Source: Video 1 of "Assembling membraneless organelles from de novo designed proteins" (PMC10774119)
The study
The authors design artificial polypeptide tags from scratch, each made of two short designed helical segments joined by a flexible linker, fuse them to proteins such as a green fluorescent protein, and study how the fusions behave in E. coli cells and as purified protein in solution.

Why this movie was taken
It is part of the in vitro tests of one design, HERD-2.2–GFP (tag fused to mEmerald), purified from E. coli. No cells are filmed. The sample is imaged while the temperature is lowered; the text gives a range of 40 °C to 5 °C. The buffer is probably 125 mM NaCl, 20 mM Tris–HCl pH 7.5 with 4% PEG 3350 as crowding agent, but this and the protein concentration are not stated for the movie. Two panels, apparently the same field: left, green fluorescence of the fusion protein (brighter means more protein); right, grey, apparently transmitted light. Scale bars 40 µm. No clock or temperature is printed; the frame interval is not given.

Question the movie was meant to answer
Does the distribution of the protein in solution change as the temperature is lowered, and if so, how?

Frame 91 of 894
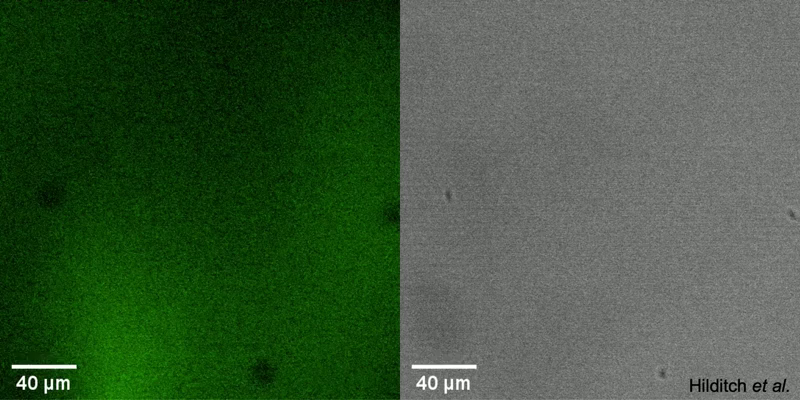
The fusion protein, HERD-2.2–GFP, is in one mixed phase at this point, spread through the buffer with no resolvable protein-rich bodies. Each molecule carries two short designed helices on a flexible linker, fused to mEmerald, a folded, largely monomeric GFP that reports local protein concentration. The helices can probably pair with helices on other molecules, and with two per chain, many weak contacts could link molecules into a loose, exchanging network. PEG, if present, would favour this by excluded volume.

Cooling tests the balance between those attractions and the mixing entropy that keeps molecules dispersed. In systems with upper-critical-solution behaviour, lowering the temperature tips this balance and the solution splits into dense and dilute phases. Rigid assembly is a real alternative outcome: the HERD-2.2 tag without GFP forms fibres, whereas the GFP fusion has been reported as droplets (PMC11027135).

Here mEmerald signal is grainy but continuous, consistent with detector noise over dissolved protein, and transmitted light shows no droplet edges. Clusters below the resolution limit could still exist. The signal is two to three times stronger in two broad regions; this could be locally richer solution, out-of-focus protein or uneven illumination, and a single image cannot tell them apart. The few dim patches coincide with small specks in transmitted light, probably debris that blocks light or excludes protein. Temperature is not shown, but this state fits the warm side of the ramp.

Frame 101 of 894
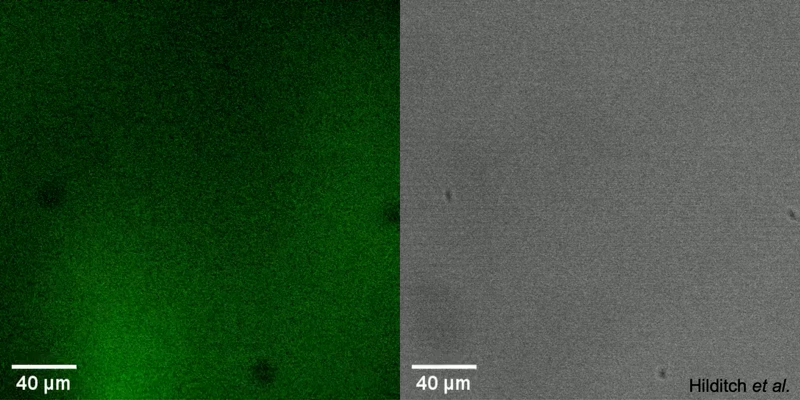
HERD-2.2–GFP stays in a single mixed phase: mEmerald signal is still continuous, and transmitted light shows no droplet edges or aggregates. Attraction between the helical tags has not yet overcome mixing entropy enough to produce resolvable dense bodies. Small, short-lived clusters could still be forming and dissolving below the resolution limit.

The fluorescence is slightly dimmer overall, but transmitted light darkens in the same step, so this is a change in the recording rather than protein leaving solution. The two brighter regions keep their place and shape, yet this is only the next acquired image, so too little has happened to say whether they are richer solution, which should spread and drift, or uneven illumination, which should not. The specks have not moved and gather no protein around them, so they are not visibly seeding a dense phase.

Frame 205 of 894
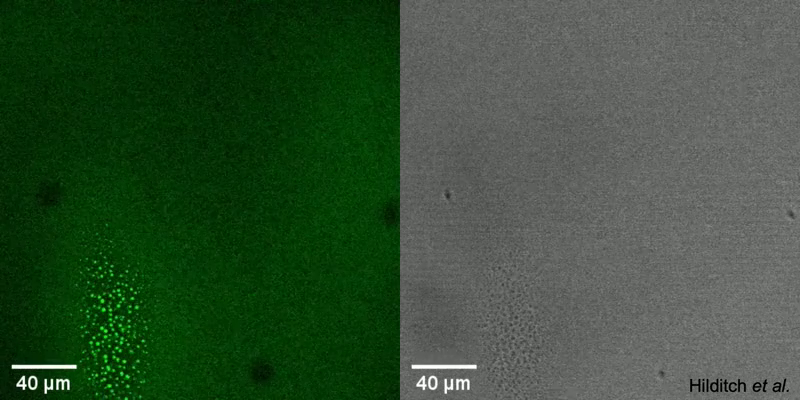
HERD-2.2–GFP has demixed in part of the field: from about frame 153 the solution there splits into protein-rich round bodies and a depleted surrounding phase. Cooling has probably made helix–helix attraction between tags outweigh mixing entropy there. The bodies also appear in transmitted light, so they are real dense material, and their roundness favours liquid droplets over rigid aggregate, though fusion has not been shown yet.

Droplets arise first where mEmerald was brightest. Before any are visible, that bright region flattens and shifts a few micrometres while dimmer solution gains signal, as dissolved protein would and fixed illumination would not. It was therefore probably richer solution, crossing its phase boundary at a higher temperature; a local temperature difference could also contribute.

The droplet front then advances roughly 70 µm. The droplets themselves drift together at about 0.3 µm per frame past the fixed specks, so the liquid is flowing and carries them roughly 15 µm of that distance; the rest is new demixing in solution that was dimmer at the start. Droplets are largest where they appeared earliest and tiny at the front, with dark gaps between them, consistent with growth by drawing in dissolved protein; coalescence may contribute. The specks still seed nothing.

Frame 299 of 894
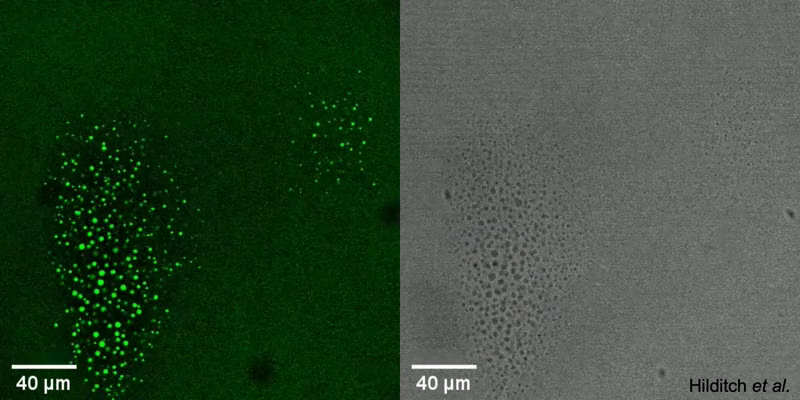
HERD-2.2–GFP keeps demixing as more of the solution crosses its phase boundary. The front of the first droplet zone advances another 80 µm or so and the zone roughly doubles in width; flow accounts for about 28 µm of this, and the advance slows. From about frame 245 a second, sparser zone nucleates separately, with uncondensed solution between the two. It arises in the other initially brighter solution, shifted along the flow, strengthening the view that local protein concentration sets where droplets form first, though uneven temperature remains possible.

Dissolved protein is being drawn into the dense phase. In a patch of droplets followed with the flow, the typical droplet's mEmerald signal about doubles while the solution around it falls to a third or less of its starting brightness. The solution farthest from both zones keeps its brightness, so bleaching cannot explain that loss.

Droplets in the older zone also become fewer and more widely spaced, and small ones can now be seen to fuse: a neighbouring pair becomes one elongated body at frame 243 and a round droplet by 247. Such quick rounding means the dense phase flows like a liquid. Ripening, in which small droplets lose protein to large ones, may add to the coarsening.

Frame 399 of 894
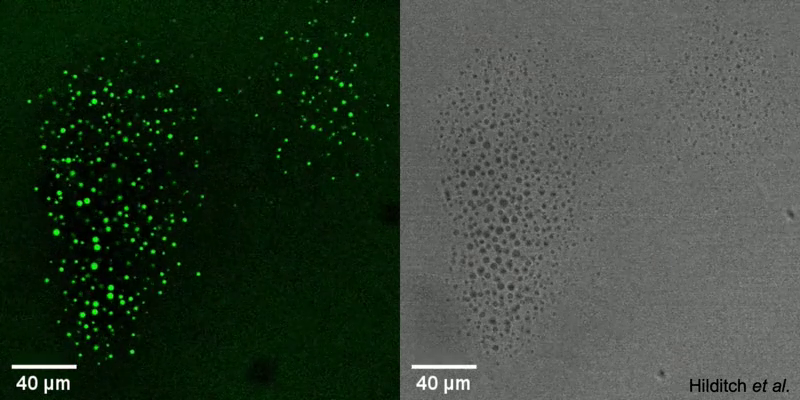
HERD-2.2–GFP droplets are coarsening by fusion while many also leave the imaged layer. Several mergers in the older zone can be followed: a touching pair becomes elongated at frame 325 and round by 331, and another merges between 387 and 395. Tag contacts therefore exchange fast enough for the dense phase to round up under surface tension. Other close pairs move along without merging in this interval, so ripening may add to growth; some of these pairs may simply sit at different heights.

In a patch followed with the flow, about 40% of fluorescent droplets disappear, but transmitted light loses only about one in eight, and its largest droplets grow. The fluorescence therefore overstates the thinning, probably because droplets leave a thin optical section. The second zone gains droplets and spreads.

Both zones are carried about 27 µm past the fixed specks, with neighbours keeping their arrangement, so the flow continues, perhaps driven by the temperature change.

The solution now dims across the whole field, even far from droplets, while the brightest droplets keep their signal. Uptake into the dense phase, in or out of this plane, fits that better than bleaching, which should dim both. Such depletion could also explain why little nucleates between the zones.

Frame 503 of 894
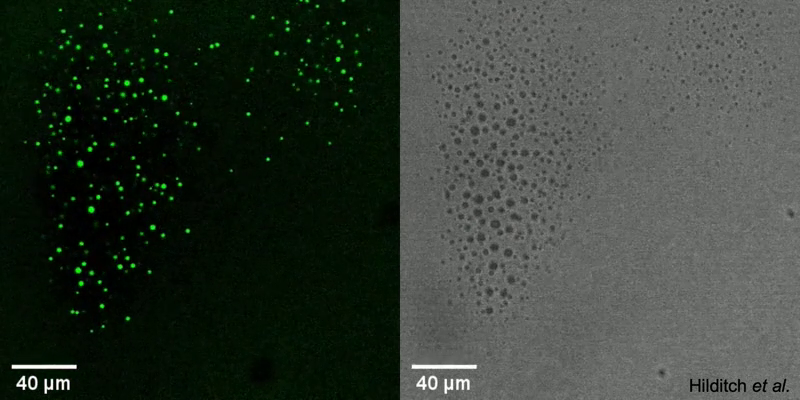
HERD-2.2–GFP droplets keep coarsening, and fusion between large ones is now plain. In the older zone a touching pair at frame 447 is one larger droplet at 451, still elongated in transmitted light; a second pair is elongated at 481 and round by the next acquired image. The dense phase flows, with surface tension acting faster than the tag contacts can lock it in place. Ripening may still contribute.

Fewer droplets carry mEmerald signal, yet transmitted light still shows many large ones where fluorescence is dark. The first newly fused droplet fades from the fluorescence between frames 477 and 485 while its dark outline stays in transmitted light, so it has left the thin optical section rather than dissolved. Settling would do this, since fusion makes droplets larger and faster-sinking, though the direction of movement is not shown.

Both zones move about 25 µm the same way past the fixed specks, so the bulk flow continues. The background dims further, even far from droplets, while the brightest droplets hold their signal; dissolved protein is therefore probably still joining the dense phase, with bleaching at most a minor part.

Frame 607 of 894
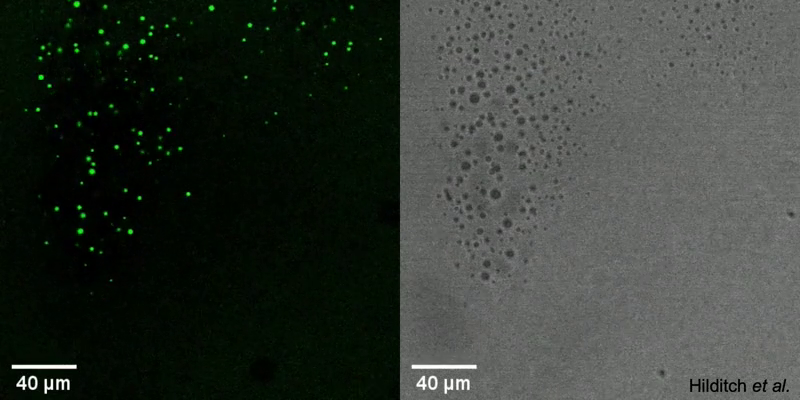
HERD-2.2–GFP remains demixed, but the dense phase now begins to spread out as films, probably on the glass. In transmitted light a large droplet in the older zone loses its sharp edge within one acquired image, around frame 547, and becomes a diffuse patch roughly twice as wide that persists; others, including one of the largest, do the same around 589–603. A droplet that dissolved would shrink with a sharp edge, so this looks like wetting on contact with a surface. Wetting of slides is common for low-tension protein droplets (PMC10586374). Fusion with dense phase already on the surface would look similar.

Far fewer droplets carry mEmerald signal in both zones, yet transmitted light keeps most of them, so many are still moving out of the optical section, as settling bodies would. One large droplet dims over successive images to a faint smudge instead of shrinking. Partial dissolution cannot be excluded for the smallest.

Fusion continues: near the trailing edge a close pair becomes peanut-shaped at frame 603 and round by 607. Another close pair and a tight triplet persist, so proximity alone does not ensure fast fusion; they may not touch, or may sit at different heights.

Both zones drift about 24 µm further past the stationary specks, so bulk flow continues.

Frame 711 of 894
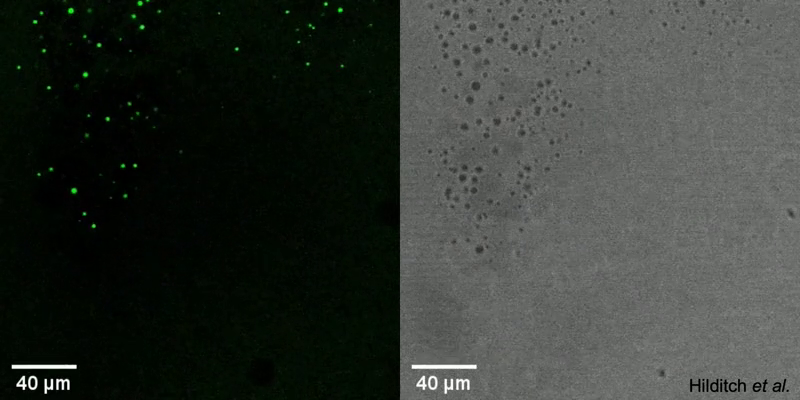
HERD-2.2–GFP droplets become scarcer within the older zone as dense phase leaves the imaged layer, and no new front of demixing appears. Transmitted light now loses about a third of the zone's droplets, including some of the largest in its interior. One large droplet collapses into a broad diffuse patch between frames 647 and 655, again as if wetting the glass, and such patches now merge across much of the zone's interior.

Dissolution fits less well: mEmerald signal does not rise around the vanishing droplets, though bleaching and dilution could hide returning protein. Some droplets also dim and then brighten on their expected drift path, including one of the pair at the zone's trailing edge. This favours movement in and out of the optical section, or fusion with an unseen neighbour.

Fusion is still fast once droplets touch: the close pair that had persisted draws together at frames 611–615 and is one round droplet by 621. Its delay was therefore probably separation, not a stiff interface. A more widely separated pair drifts without merging.

Steady flow carries both zones about 23 µm past the fixed specks, so part of the second zone's loss is droplets leaving the field.

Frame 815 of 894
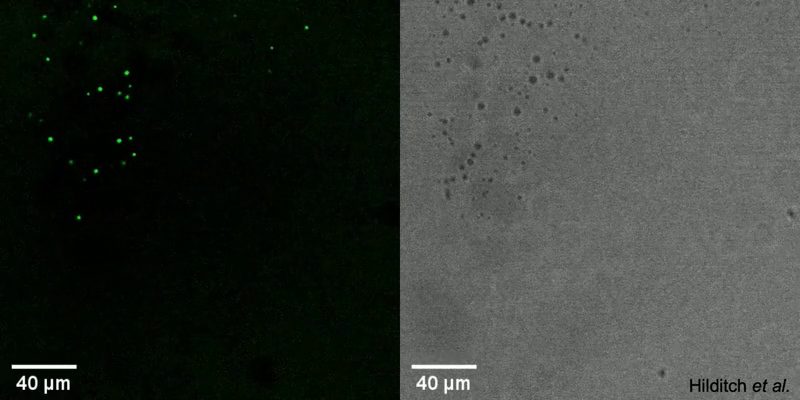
HERD-2.2–GFP remains demixed, with dense phase still leaving the imaged layer faster than new droplets replace it. Transmitted light loses roughly half of the older zone's droplets. Losses include many of the largest, while mid-sized droplets mostly survive; small ones also go, or fall below detection. One large droplet abruptly becomes a diffuse smear at frames 741–751, so the large losses fit settling and wetting of the glass on contact, while dissolution or ripening of the smallest remains possible. One of the largest fluorescent droplets likewise dims away in steps. The mEmerald background still shows no rise.

The diffuse patch inside the older zone stays in place while droplets drift past it by about 17–20 µm. That favours dense phase spread on a surface over unfocused droplets carried by the flow. Droplets seen in transmitted light also travel about 15% slower than those in the fluorescent section, as expected if many now lie nearer a stationary wall.

The flow has slowed, yet it helps empty the second zone, now down to a few fluorescent droplets. Survivors stay round, and the separated pair still does not merge; one member dims and rebrightens, consistent with changing height.

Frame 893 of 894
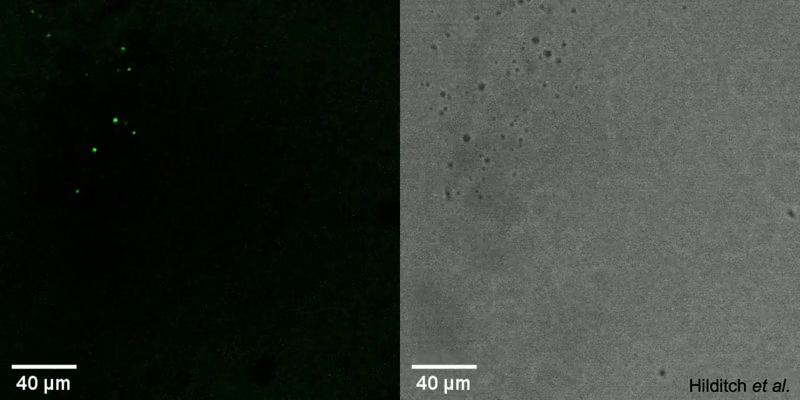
HERD-2.2–GFP ends the movie demixed, with droplets still fusing and leaving the imaged layer. Near the older zone's trailing edge, a row of close droplets in transmitted light breaks up in two ways. Two touching members become one elongated body at frame 867 and a larger round droplet by 875, so the dense phase still flows late in the movie. Others in and beside the row vanish abruptly, and a new diffuse patch darkens where some of them were, again as if they wet the glass. A separated fluorescent pair again stays unmerged.

Two bright droplets fade in steps, while another near the trailing edge dims and rebrightens, fitting changes in height. Some small droplets outlast larger ones and the mEmerald background does not rise, so settling or wetting still fits better than dissolution. The older diffuse patch stays while droplets drift about 14 µm, and this flow carries others out of the field. The second zone has lost its fluorescent droplets.

Overall, a mixed solution became round, fusing droplets, consistent with cooling-induced liquid–liquid separation; without a temperature readout or rewarming, this movie cannot establish the transition temperature or reversibility.

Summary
HERD-2.2–GFP starts as a mixed solution with no resolvable dense bodies (frames 91–101). Each tag carries two helices that can probably pair with those on other molecules, so cooling can let many weak contacts outweigh mixing entropy. From about frame 153 the protein demixes into round, mEmerald-rich droplets, also visible in transmitted light, where fluorescence was brightest. By frame 299 this zone has expanded and a second has nucleated (from about 245) in solution that was also initially brighter. Droplets grow by taking up dissolved protein: their signal rises while solution near them darkens and distant solution at first does not. They also fuse, with touching pairs turning elongated and then round within a few acquired images (243–247, 325–331, 447–455, 481–485, 603–607, 867–875). Bulk flow, 0.3 slowing to 0.2 µm per frame, carries droplets past stationary specks from their first appearance. From about 300 droplets thin out in fluorescence faster than in transmitted light, so many leave the optical section. From about 547 large droplets collapse into wide stationary patches, probably by settling on and wetting the glass. Only frame numbers are available, so true rates are unknown.

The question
Yes, the distribution changes: dispersed HERD-2.2–GFP condenses into round, protein-rich droplets that grow and fuse. Frames 91 and 101 against 205 show this clearly, and 299–503 show the coarsening. Repeated fusion with rapid rounding, up to the end of the movie, supports liquid–liquid separation over rigid aggregation; the tag without GFP instead forms fibres (PMC11027135). The link to temperature is only partly answered. Cooling is known from the background, but no temperature is displayed, there is no constant-temperature control, and flow, uneven concentration or evaporation could contribute. The later loss of droplets (547–893) should not be read as remixing: mEmerald background falls or stays flat. In the paper's companion movie, titled as showing reversibility, droplets do clear, and there they shrink with sharp edges, smaller ones first, while the background roughly doubles. This movie alone gives neither transition temperature nor reversibility.

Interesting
1. Solution between droplets becomes several times darker than nearby solution that never visibly demixes (frame 503). The outer protein could be supersaturated but not nucleated, or its temperature or PEG content could differ; out-of-focus light could mislead. High confidence in the contrast, low in the cause. Test: calibrated mEmerald concentration, PEG labelling and local thermometry in a sealed, uniform chamber.

2. Large droplets lose their edge within one acquired image and leave a patch about twice as wide that stays put as others drift past (547–893). Dense phase probably settles and wets the glass, as low-tension droplets commonly do on untreated slides (PMC10586374). Good confidence in spreading, moderate in the glass being the surface. Test: z-stacks through the cooling ramp, comparing bare with passivated glass.

3. Touching pairs fuse within a few acquired images even late (867–875), yet some close pairs stay apart for long periods; one finally merged at 611–621. Different heights or a remaining gap are the likelier reason; slow film drainage or stiffening tag contacts is less likely for these droplets. Test: fast three-dimensional imaging, optical-tweezer fusion and FRAP at different droplet ages and temperatures.

